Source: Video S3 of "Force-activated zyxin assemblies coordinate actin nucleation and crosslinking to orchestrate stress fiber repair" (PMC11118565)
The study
The authors use purified proteins, without cells, to ask how the LIM-domain protein zyxin works with actin-binding partners when actin filaments are under myosin force. Filaments lie on coverslips carrying immobilised myosin motors; ATP switches motor force on.

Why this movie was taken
It examines zyxin together with the actin crosslinker α-actinin, with ATP (force) and without ATP (no force). TIRF microscopy, about one frame every 3 s. Actin is 30% ATTO 488-labelled (cyan), α-actinin-Halo:JF549 is yellow, zyxin-Halo:JF646 is magenta. The file opens with a title card and joins several clips. The final clip (25 nM zyxin, 50 nM α-actinin, +ATP) shows, left to right, the merge, then zyxin, α-actinin and actin alone in inverted grey (dark = signal); layouts of the other clips are not confirmed. The authors call elongated zyxin signals on filaments "patches". Clock is minutes:seconds; scale bar 2 µm.

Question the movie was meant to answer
Where do α-actinin and zyxin appear on actin filaments relative to each other, with and without motor force, and how are the filaments arranged over time?

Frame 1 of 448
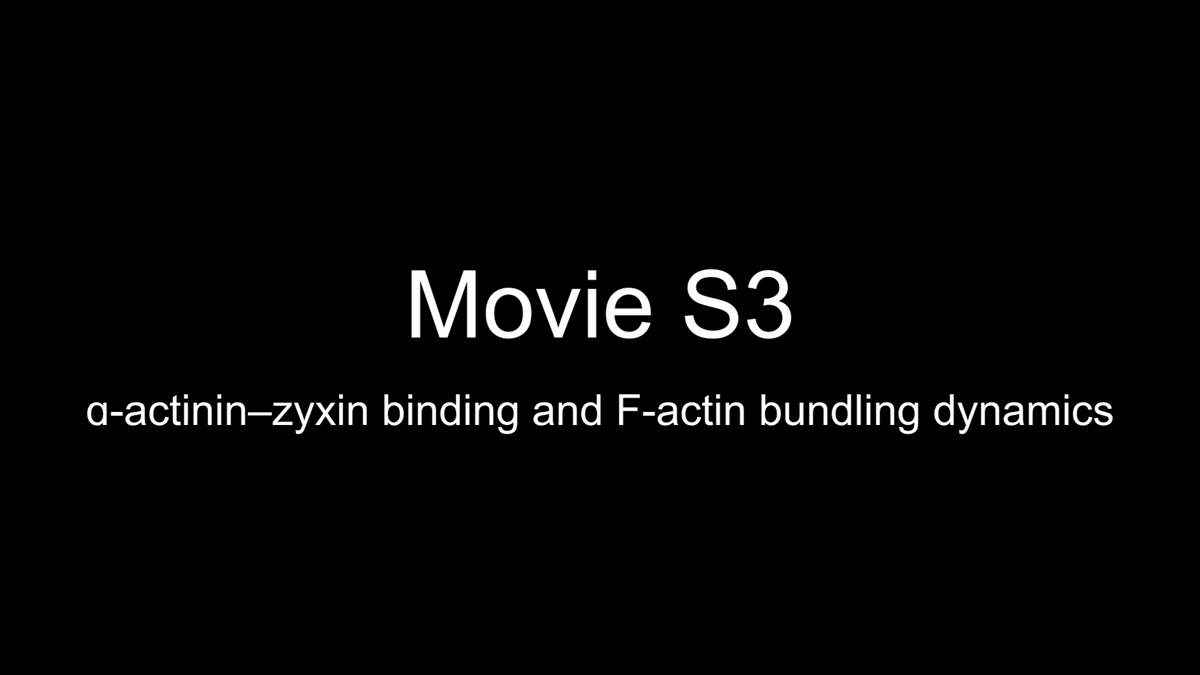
The system is a minimal, cell-free version of a stress fiber under load: actin filaments held on a coverslip by immobilised myosin motors, with zyxin and α-actinin free to bind. With ATP, the motors cycle and pull; where neighbouring motors work against each other, a filament can be strained, bent or broken. Without ATP, myosin heads should stay locked to actin in rigor, so filaments are anchored but not actively pulled.

From other work, zyxin's C-terminal LIM domains recognise tensed actin, and its N-terminal region binds α-actinin. α-Actinin is an antiparallel dimer with an actin-binding domain at each end, so it can crosslink filaments whether or not they bear force. In cells, zyxin gathers at strained or torn stress-fiber sites and brings in α-actinin and VASP, which help restore the fiber.

The experiment asks whether zyxin patches on loaded filaments also hold α-actinin, which of the two arrives first, and whether the pair draws filaments into bundles. The no-ATP condition separates force-dependent binding from ordinary crosslinking.

No filaments are visible yet: this is a title card naming α-actinin–zyxin binding and F-actin bundling, so the starting state of the proteins cannot be judged.

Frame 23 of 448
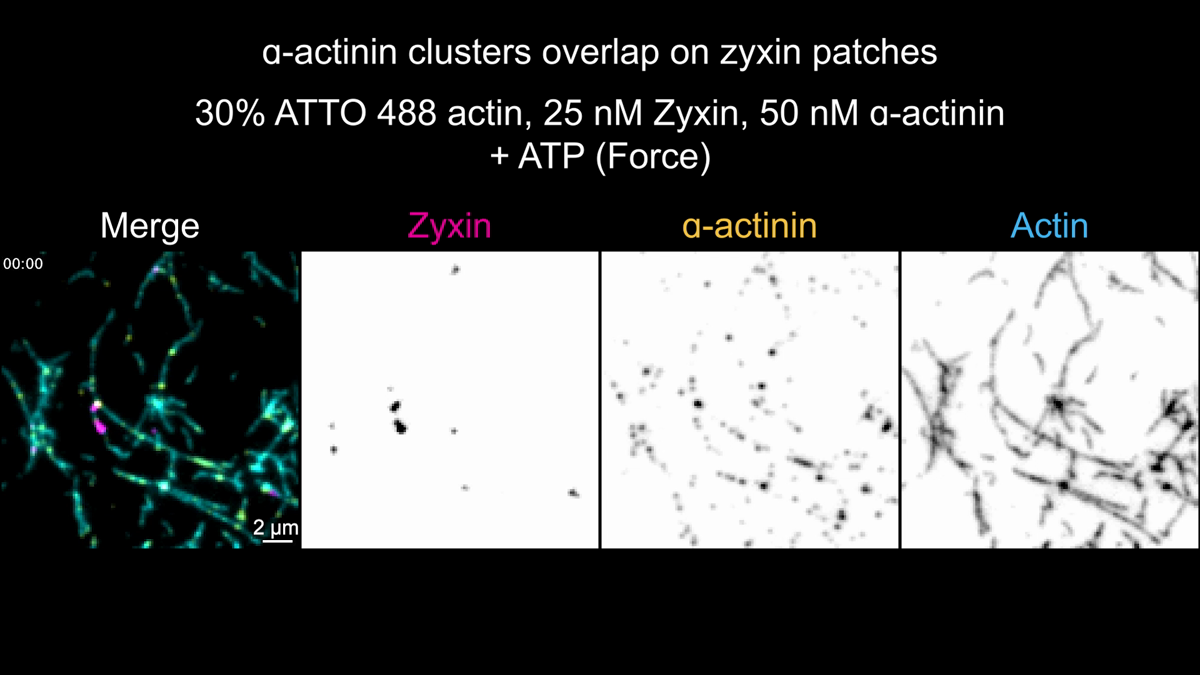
With ATP present, zyxin is confined to a few places while α-actinin is scattered widely over the actin, as expected if zyxin needs a particular filament state and α-actinin mainly needs actin. At 00:00 the strongest zyxin signal is a close pair of patches at a fork: the upper one sits at the bend of a long curved filament, and the lower one, about 1 µm long, lies on a thinner side filament that leaves the bend. Elsewhere there are only a few small spots, although filaments are abundant.

α-Actinin forms many puncta and some short stretches along filaments, most without detectable zyxin. One bright α-actinin cluster overlaps the upper zyxin patch, whereas the larger lower patch has little, so the two are not yet matched throughout. Tension at the fork probably exposes zyxin's binding site, but a single frame cannot show load or which protein arrived first.

The actin is already partly organised into thick strands, crossings and a star-like focus, alongside short pieces. α-Actinin crosslinking and myosin pulling could both contribute; breakage has not been seen.

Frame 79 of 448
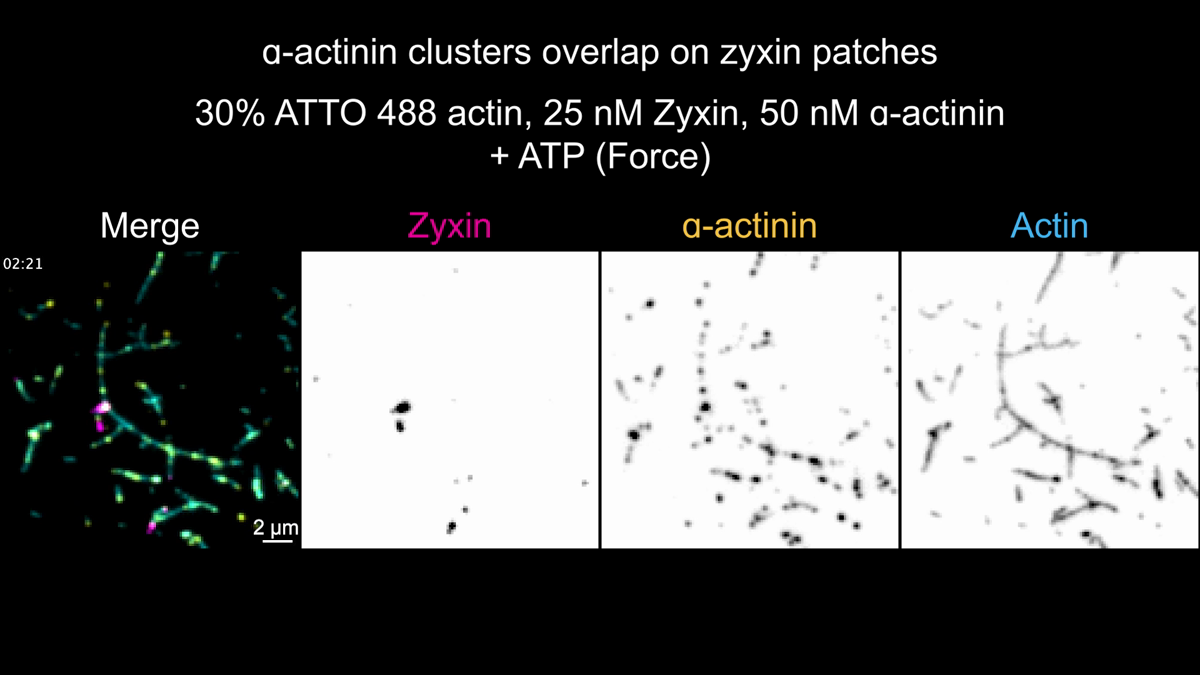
Motor activity is dismantling and rearranging the actin network, while zyxin holds fixed places as filaments slide past. By 02:21 the dense strands on one side and the star-like focus have been reduced to short rods, probably by myosin sliding filaments apart and compacting them. One filament slides free of the focus at about 00:30 and has swung over to the long curved filament by 01:51, which bleaching could not mimic.

At the fork, the upper zyxin patch stays matched with a bright α-actinin cluster and lengthens from about 0.8 to 1.2 µm, which fits a junction that is probably still loaded. The lower patch shrinks but does not follow its side filament: that filament slides out of it by about 01:12, leaving zyxin beside a small α-actinin punctum with almost no visible actin. Zyxin there may sit on a strand too thin to see, or adhere to the glass.

At a crossing, zyxin is lost at 02:12 as a connecting strand detaches, while the α-actinin cluster stays on its rod; this fits release of tension. A new zyxin patch at the tip of a lower fragment has little α-actinin.

α-Actinin is now concentrated on the surviving rods, mostly without zyxin, consistent with ordinary crosslinking.

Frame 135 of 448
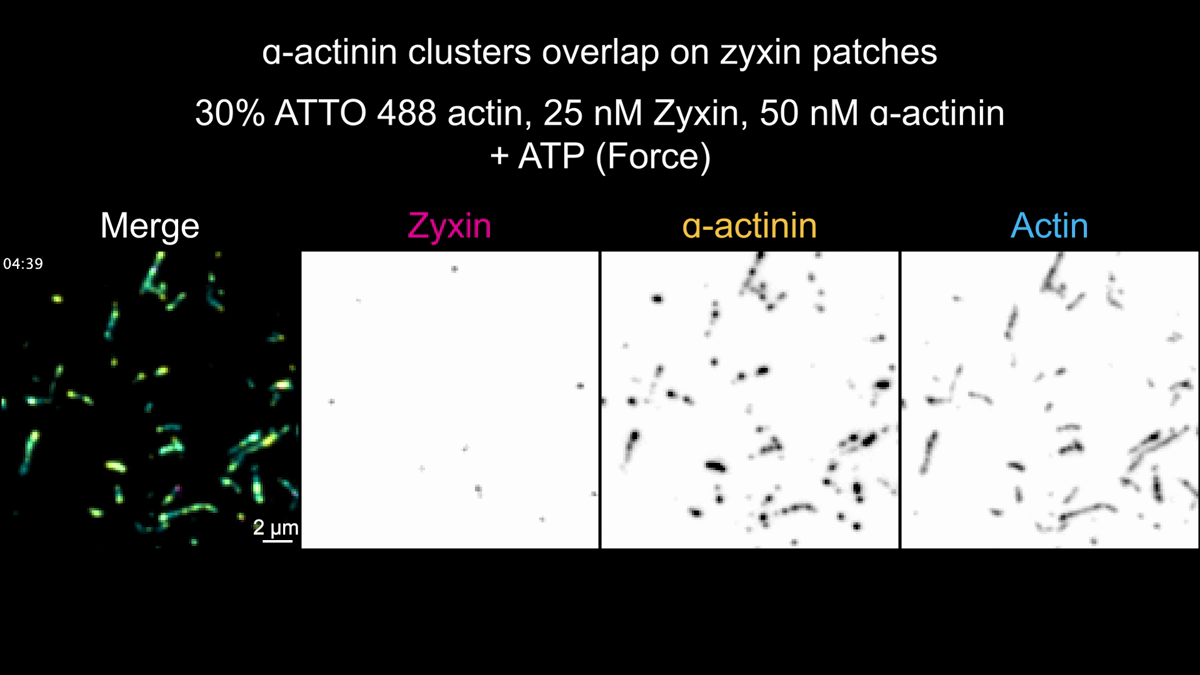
Zyxin leaves abruptly as junctions come apart, while α-actinin stays on the fragments. Between 02:30 and 02:33 the long curved filament parts at its zyxin-marked bend. The upper patch vanishes in that same 3 s step, and the bright α-actinin cluster remains on the end of one receding piece, so overlap with α-actinin did not keep the junction intact. The likely cause of zyxin loss is that separation released the tension holding it.

Zyxin then gathers at the other severed end by 02:39 and extends to about 1.4 µm by 02:51, beyond the visible actin and without α-actinin, before vanishing at 02:57. Such a tail shows that zyxin can assemble at a break without α-actinin; it may mark a strand too thin to see, still under load.

The patch on the lower fragment fades by 02:48, then regrows from 02:54 where short filaments converge. It reaches about 1.9 µm, mostly beyond a rod tip with α-actinin at its edge, and is lost all at once between 04:09 and 04:12 as the focus loosens. One patch growing while another fades argues against bleaching alone.

Myosin probably also breaks the remaining filament into the short pieces seen by 04:18, as it fragments filaments in other gliding assays (PMC4995457). α-Actinin still decorates these rods, some lying side by side as if crosslinked, without needing zyxin.

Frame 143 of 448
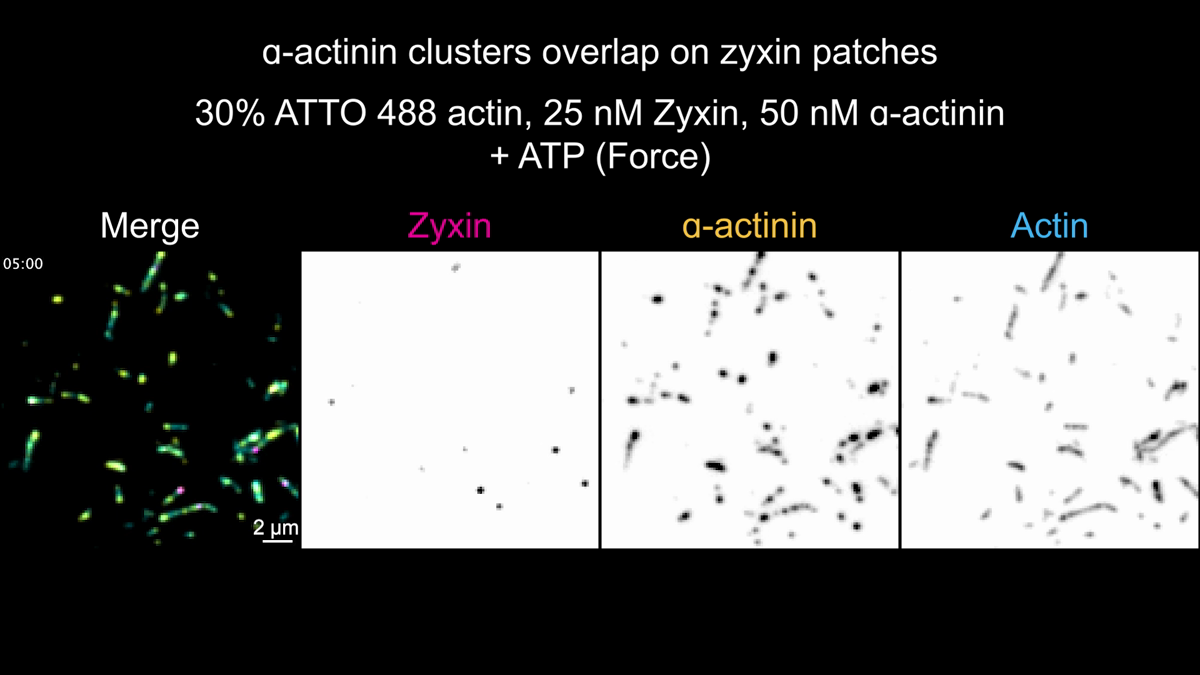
Zyxin is no longer holding large patches on this broken-up network; it binds small sites briefly, while α-actinin stays bound to the same rods. A zyxin spot at an α-actinin-rich rod end brightens around 04:48–04:51, then fades, although actin and α-actinin there hardly change. Another, at the tip of a short rod with a moderate amount of α-actinin, brightens, dims and brightens again by 05:00. Two more strengthen at 04:57–05:00, one beside the surviving bundle and one on a nearby rod, both where α-actinin is far from its strongest. α-Actinin is therefore neither sufficient to hold zyxin nor always abundant where it binds.

Short rods can probably still be strained briefly by opposing motors, but none of these spots grows into an elongated patch, and a few molecules binding or blinking could look the same.

Myosin probably keeps the rods moving: a forked pair separates, leaving a straight rod and small pieces, and a short α-actinin-coated rod glides away with its coat. Neighbouring filaments in the bundle remain together, consistent with α-actinin crosslinks.

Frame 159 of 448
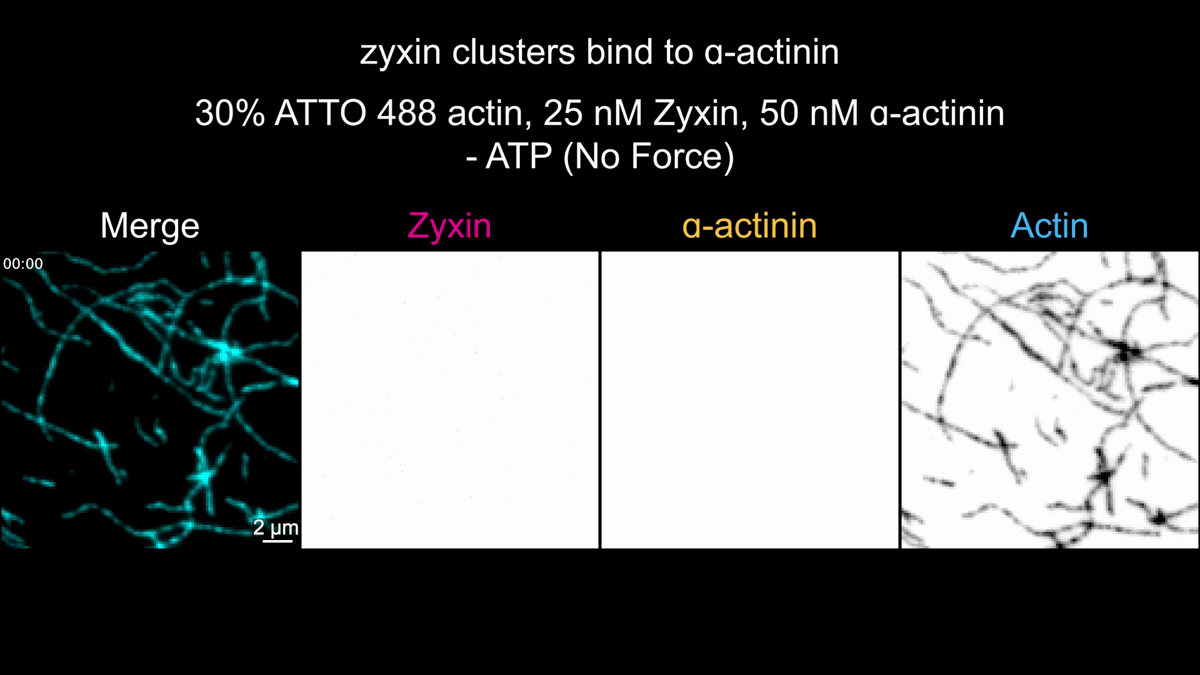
A new experiment begins here without ATP, on a different set of filaments, so the short rods have not regrown. Myosin should hold this actin in rigor without cycling, and at 00:00 the filaments are mostly long, many of them wavy and running continuously through crossings, unlike the fragments left after five minutes with ATP. That fits motor activity driving the breakup, though a starting frame cannot yet show that this network stays intact.

Neither zyxin nor α-actinin is detectably bound. Zyxin's absence alone would suit unstrained actin, but α-actinin does not need force and should coat these filaments, so both proteins probably have only just been added or have yet to arrive. This frame is therefore a baseline, not evidence that zyxin needs tension.

Thick strands and star-like foci are already present, so my earlier suggestion that α-actinin or myosin pulling built such foci is weakened: filaments may simply clump or overlap as they land.

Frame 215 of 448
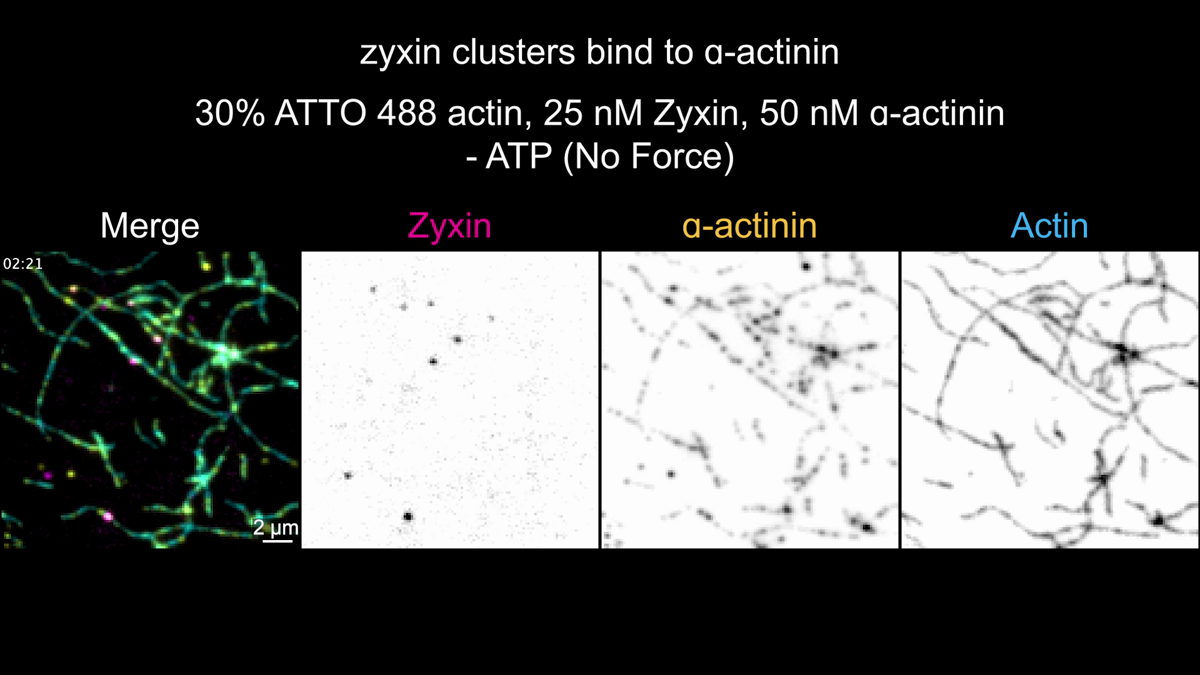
Without motor cycling, α-actinin coats the actin while zyxin stays restricted to a few compact spots. α-Actinin appears as scattered puncta by 00:24 and fills in steadily through 02:21, most densely at the star-like foci and thick strands, where overlapping filaments probably offer more sites and bridges for its two actin-binding ends. This supports the view that 00:00 preceded protein arrival.

Zyxin lands at full brightness on a thick strand at 00:45, on a filament of the branched network at 01:24 and on a lower filament at 01:30. At the last two, α-actinin jumps up within the same 3 s step, so zyxin probably arrives with α-actinin as one cluster rather than docking on a punctum that was already strong. All three persist, varying in brightness, but none spreads into an elongated patch. Most α-actinin lacks zyxin, and some zyxin spots away from strong actin have little or no α-actinin. Because such spots form without ATP, my earlier reading of small spots as brief strain is weakened.

The filaments keep their positions and crossings, as rigor attachment predicts, so motor cycling probably drove the earlier breakup. α-Actinin binding has not visibly drawn them into new bundles.

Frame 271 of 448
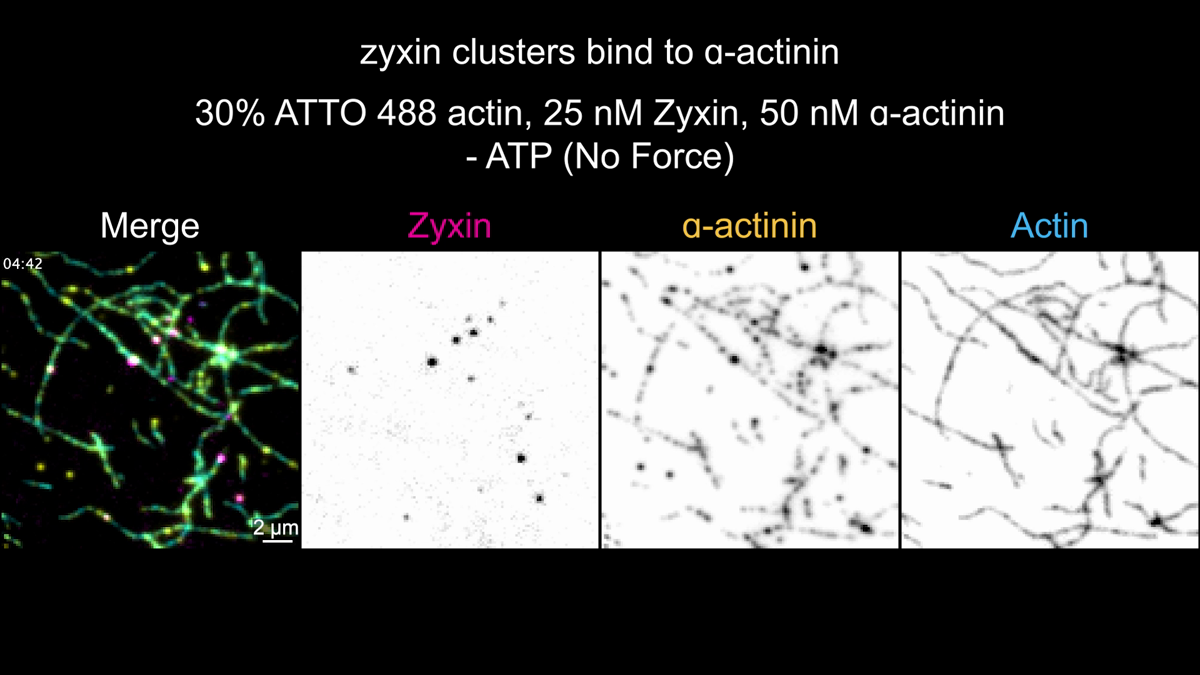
Without motor cycling, zyxin keeps arriving as compact clusters, some together with α-actinin and some onto α-actinin already bound, but none spreads along the actin. On the long curved filament both proteins step up at 03:00, as if one cluster landed. On the thick strand the order is reversed: zyxin has been there for over three minutes when α-actinin rises sharply at 04:09. Zyxin also joins a branch tip near the lower focus at 03:27, where α-actinin changes little.

Binding between zyxin's N-terminal region and α-actinin (PMC3749209) could explain all three orders. A pair that lands away from any visible filament at 02:45–02:48 suggests that they can associate without actin, though sticking to the glass could look the same. Much α-actinin still lacks zyxin.

Zyxin brightness flickers within seconds while α-actinin beside it stays steady. The spot on the lower filament is dark at 04:18 and bright again at 04:21, which fits dye blinking or a few exchanging molecules, not tension release. One longer-lived spot in the branched network disappears at 04:09 as another lights about 1 µm away, so zyxin may have moved between two α-actinin sites that did not change. The actin barely moves, and α-actinin has formed no obvious new bundles.

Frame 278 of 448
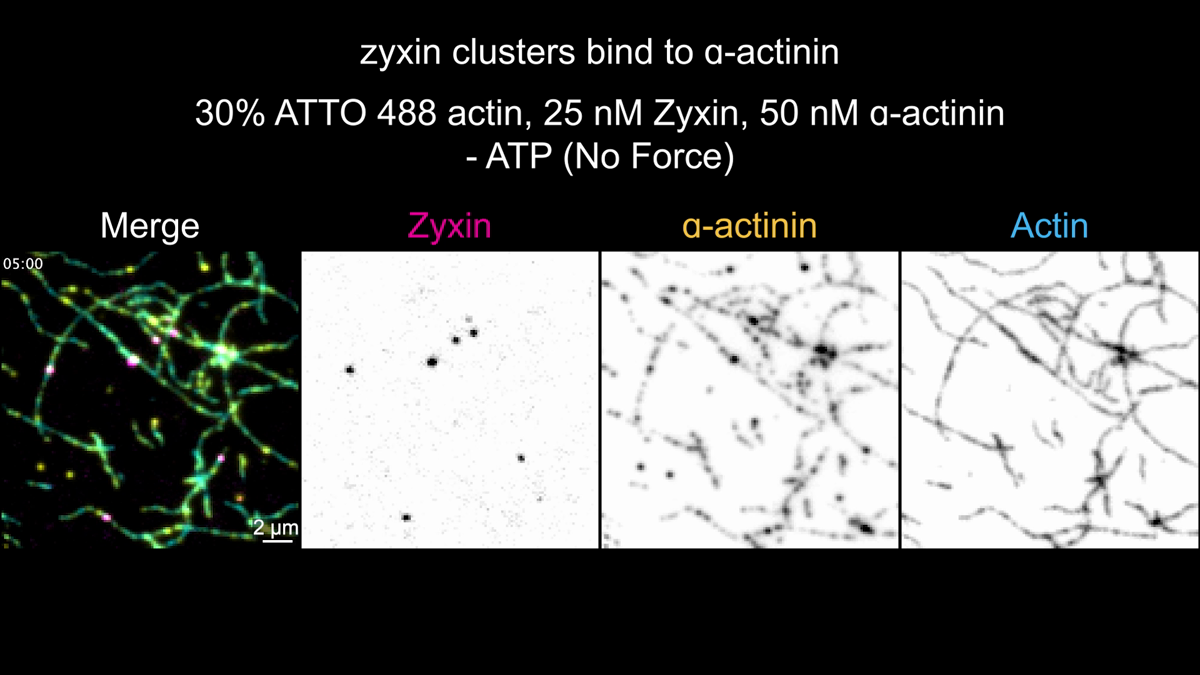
Zyxin stays at fixed α-actinin-bearing sites on actin that is not being actively pulled, and its signal flickers there without a matching change in α-actinin. On the long curved filament, zyxin dims around 04:42–04:45 and is strong from 04:51 to 05:00, over a nearly constant α-actinin punctum. The lower filament behaves alike, dimming for one frame at 04:42 and then remaining bright. These dips last seconds and zyxin never fully leaves either site, so they are better explained by blinking, or exchange within a small cluster, than by zyxin departing and returning to a reusable dock.

The off-filament pair keeps its α-actinin while its zyxin fluctuates and is weak at 05:00. Because each site dims at its own moment, uniform bleaching or a focus change is unlikely.

The thick-strand cluster stays strong in both proteins, and the branch-tip cluster fluctuates. None elongates, most α-actinin still lacks zyxin, and the actin holds its arrangement, as expected in rigor.

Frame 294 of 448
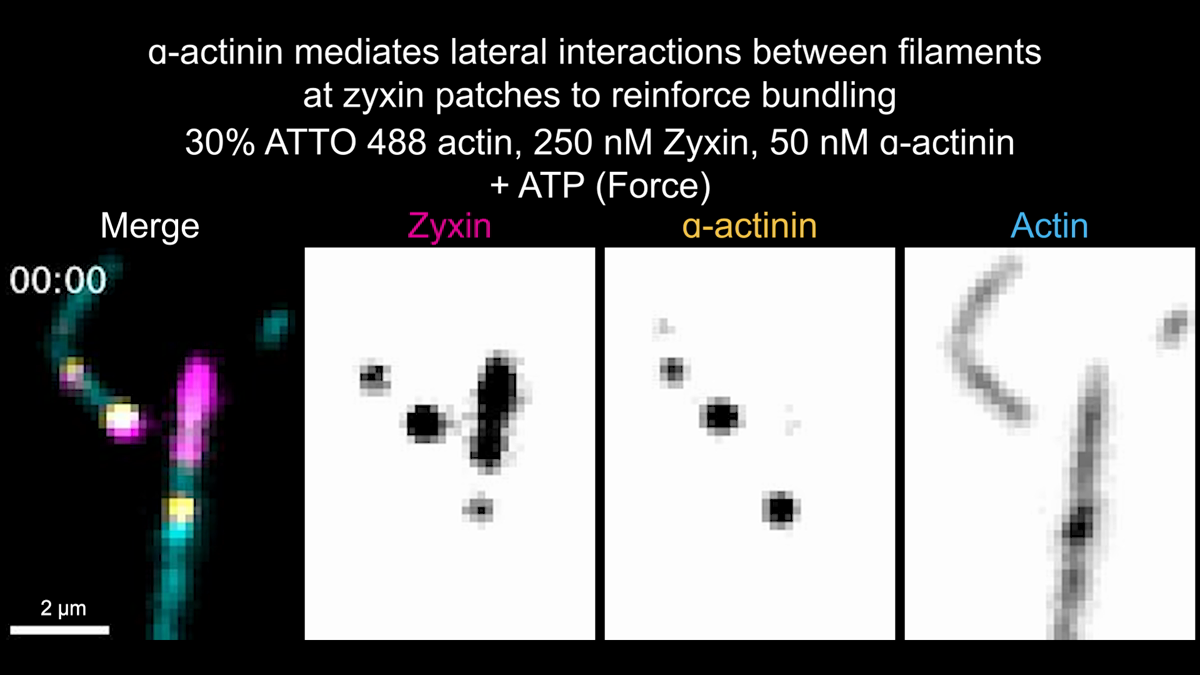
Zyxin can occupy a long stretch of loaded actin with almost no α-actinin beside it. This is a new experiment with ATP and ten times more zyxin than in the first ATP clip. At 00:00 one patch runs about 2 µm along the end region of a straight filament. No zyxin spot elongated like this without ATP, so motor tension probably exposes binding sites along that stretch. The first ATP clip reached a similar length at 25 nM zyxin, so the higher concentration is not essential, though it could help; one frame cannot show load.

α-Actinin sits in compact puncta outside the patch. One lies further along the same filament with a little zyxin, close to a spot of denser actin where filaments may overlap. Two more are on a separate curved filament, each matched with zyxin; the stronger is at the end facing the patch. These matched spots resemble the compact zyxin–α-actinin clusters seen without ATP, so both binding modes may operate here.

The two filaments are still apart, so no bridging or bundling between them has been shown.

